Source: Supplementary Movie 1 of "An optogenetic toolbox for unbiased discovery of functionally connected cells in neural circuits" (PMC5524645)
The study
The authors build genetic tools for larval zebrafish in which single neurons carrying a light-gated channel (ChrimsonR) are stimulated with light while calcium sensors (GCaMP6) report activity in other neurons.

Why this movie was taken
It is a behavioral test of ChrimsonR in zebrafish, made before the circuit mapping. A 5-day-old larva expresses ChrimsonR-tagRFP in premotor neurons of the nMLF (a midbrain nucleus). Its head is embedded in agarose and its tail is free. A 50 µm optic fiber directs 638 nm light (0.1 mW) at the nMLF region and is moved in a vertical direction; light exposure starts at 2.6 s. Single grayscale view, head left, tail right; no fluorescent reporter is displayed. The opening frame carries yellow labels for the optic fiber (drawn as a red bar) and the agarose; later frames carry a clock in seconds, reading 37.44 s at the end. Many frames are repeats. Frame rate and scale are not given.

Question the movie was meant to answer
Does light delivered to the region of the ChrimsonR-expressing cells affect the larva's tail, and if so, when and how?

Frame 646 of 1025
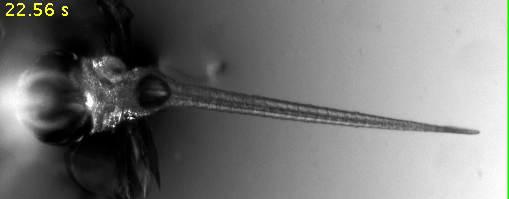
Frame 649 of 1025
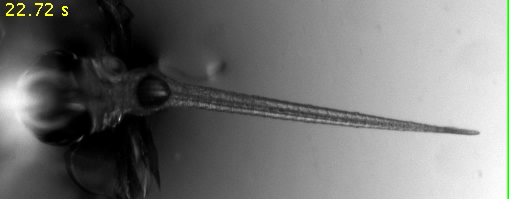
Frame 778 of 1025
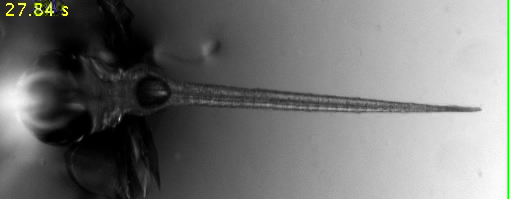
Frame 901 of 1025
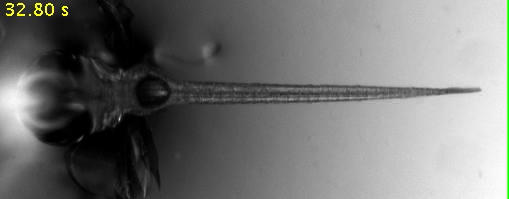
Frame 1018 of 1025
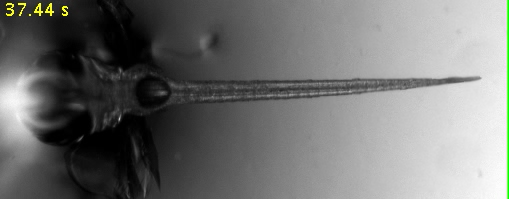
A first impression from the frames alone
Posture outlasts the light by nearly 15 s: fast to engage, slow to release. Seen: bends begin within tenths of a second of light onset or the second fiber shift and reach several degrees per second, but after light-off the tail holds about 0.3 s and then returns at roughly 0.3-2 degrees per second, ending about 1 degree from rest. While light was on, the tail swung back from the opposite bend far faster, so the tissue does not limit speed. Established: ChrimsonR closes far sooner than this. Inference: persistent firing in nMLF or spinal motor neurons, plateau-like motor neuron states, slow neuromodulation or slow muscle relaxation could hold a decaying postural memory. Because the fast return could be actively pulled, passive viscoelastic creep is not excluded.

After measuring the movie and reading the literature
Fish tail straightens slowly after light-off
In one young zebrafish, at one light-off, the tail took about 15 seconds to drift back almost straight after the light that had bent it stopped; the authors had already plotted this curve, and whether nerves or passive tissue cause it is untested.

First, the limits. This is one larva and one light-off (1 of 1). The tests that would give a cause, a paralysed tail bent by hand, an opsin-negative larva, or recordings after light-off, cannot be run on this material. The slow return is seen; everything about its cause is untested.

The behaviour is real. When the light stops the tail is bent 10.6 deg; it has recovered half by 6.8 s, 90 % by 13.9 s, and ends 0.8 deg from rest. A separate tip measurement agrees, and head, agarose and swim bladder stay within about 0.3 px.

The contrast 'fast to engage, slow to release' needs trimming. Only the first second or so of each bend is fast; the rest creeps under light at 0.8-1.5 deg/s, near the release speed. The brief hold is about the onset latency. The cleanest fast movement, 9.6 deg/s at the 16.3 s reversal against 0.67 deg/s on release, may be pulled by the other side.

I tested that objection with linear creep models. Fitted to the lit period, they over-predict recovery in the first dark second about threefold, 4.1-4.8 against 1.5 deg. A kernel from the first 16 s predicts the held-out lit reversal well (0.82 of 19.7 deg) but the release poorly (2.1 of 9.9 deg). Three measurements go against reading this as nerve activity outlasting the light. Zero-drive models fitted to all the data follow the release to 0.6 deg with an 8 s time constant, though they then fit the lit period worse. Allowing residual drive either gives no gain or gives a drive of the wrong sign. And the paper's own calcium data show ChrimsonR-expressing nMLF cells decaying with a half-time of about 0.8 s after a 200 ms pulse, though 20 s of light was not tested. I therefore put outlasting drive and passive or activity-dependent trunk mechanics at about 40 % each. The pectoral fin drifts before light as well as after, so it adds no support.

The authors already show the result: Supplementary Figure 2C plots this fish's tail angle through light-off to 38 s, slow ramp included, with the fibre almost still. Neither legend nor text remarks on it. The nearest other paper opened, PMC10006170, ties nMLF to slow hypaxial muscle and sustained bends. What is left as new is the timing and the model comparison. The earlier nMLF study it cites was not read and may describe slow release.

Verdict: real, already plotted, mechanism open.

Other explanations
(B) Passive or state-dependent trunk mechanics, about 40 %. For: slow creep is in every lit bend; an 8 s linear time constant fits lit and dark data moderately; the return is a near-scaled shape (distal/proximal slope ratio 1.0-1.2 until 34 s; at 37 s displacements are too small to trust). Against: a fixed kernel fitted to lit data over-predicts early recovery about threefold. A trunk that is stiffer when muscle is active would escape that objection and was not modelled.
(C) Light-response or spontaneous posture change, about 15 %. For: no opsin-negative control; the pectoral fin drifts slowly before light and moves non-monotonically after it. Against: tail rest is steady to 0.03 deg before light, direction follows fibre side.
(D) Mount slip or editing, about 5 %. Against: landmarks steady to about 0.3 px, clock even.
Slow channel closure: unlikely from established kinetics and from the fast nMLF calcium decay in Supp. Fig. 6.

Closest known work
PMC5524645 (opened by passages; Supp. Figs 2 and 6 and Fig. 1 viewed): same fish, same curve, plotted without comment. Left as new: only the timing numbers and the model comparison.
PMC10006170 (opened by passages), nearest other paper: nMLF to slow-type posterior hypaxial muscle makes a sustained body bend in head-embedded larvae; 5 s optogenetic activation of the upstream tangential nucleus evokes it, with time courses plotted in its Fig. 5k, which I could not view. Same: slow postural bend through the same nucleus. Differs: vestibular drive; I found no statement on how long the bend outlasts light. Its ref. 26, an optogenetic nMLF study (I take it, from memory, to be Thiele, Donovan and Baier 2014), was not found or read and may already show slow release.
PMC3640207 (search opening only): light-evoked J-turns, a different behaviour.
PMC3525839 (search opening only): plateau potentials in developing zebrafish spinal interneurons; a lead only.

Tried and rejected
Single exponential to rest: rms 0.52 deg, worse than a straight line (0.31). Exponential with free offset fits (0.18) but heads to +10 deg past rest, so its 22 s time constant has no physical meaning. Third time constant: collapsed onto the second, no gain. Residual-drive fits: wrong sign or no gain. Fin as a second effector with the same memory: dropped, it drifts before light too. First tracker was misled near the base by an out-of-focus fin; replaced. Mount drift: rejected. My first report rated residual drive at 50 %; lowered after a check and Supp. Fig. 6.

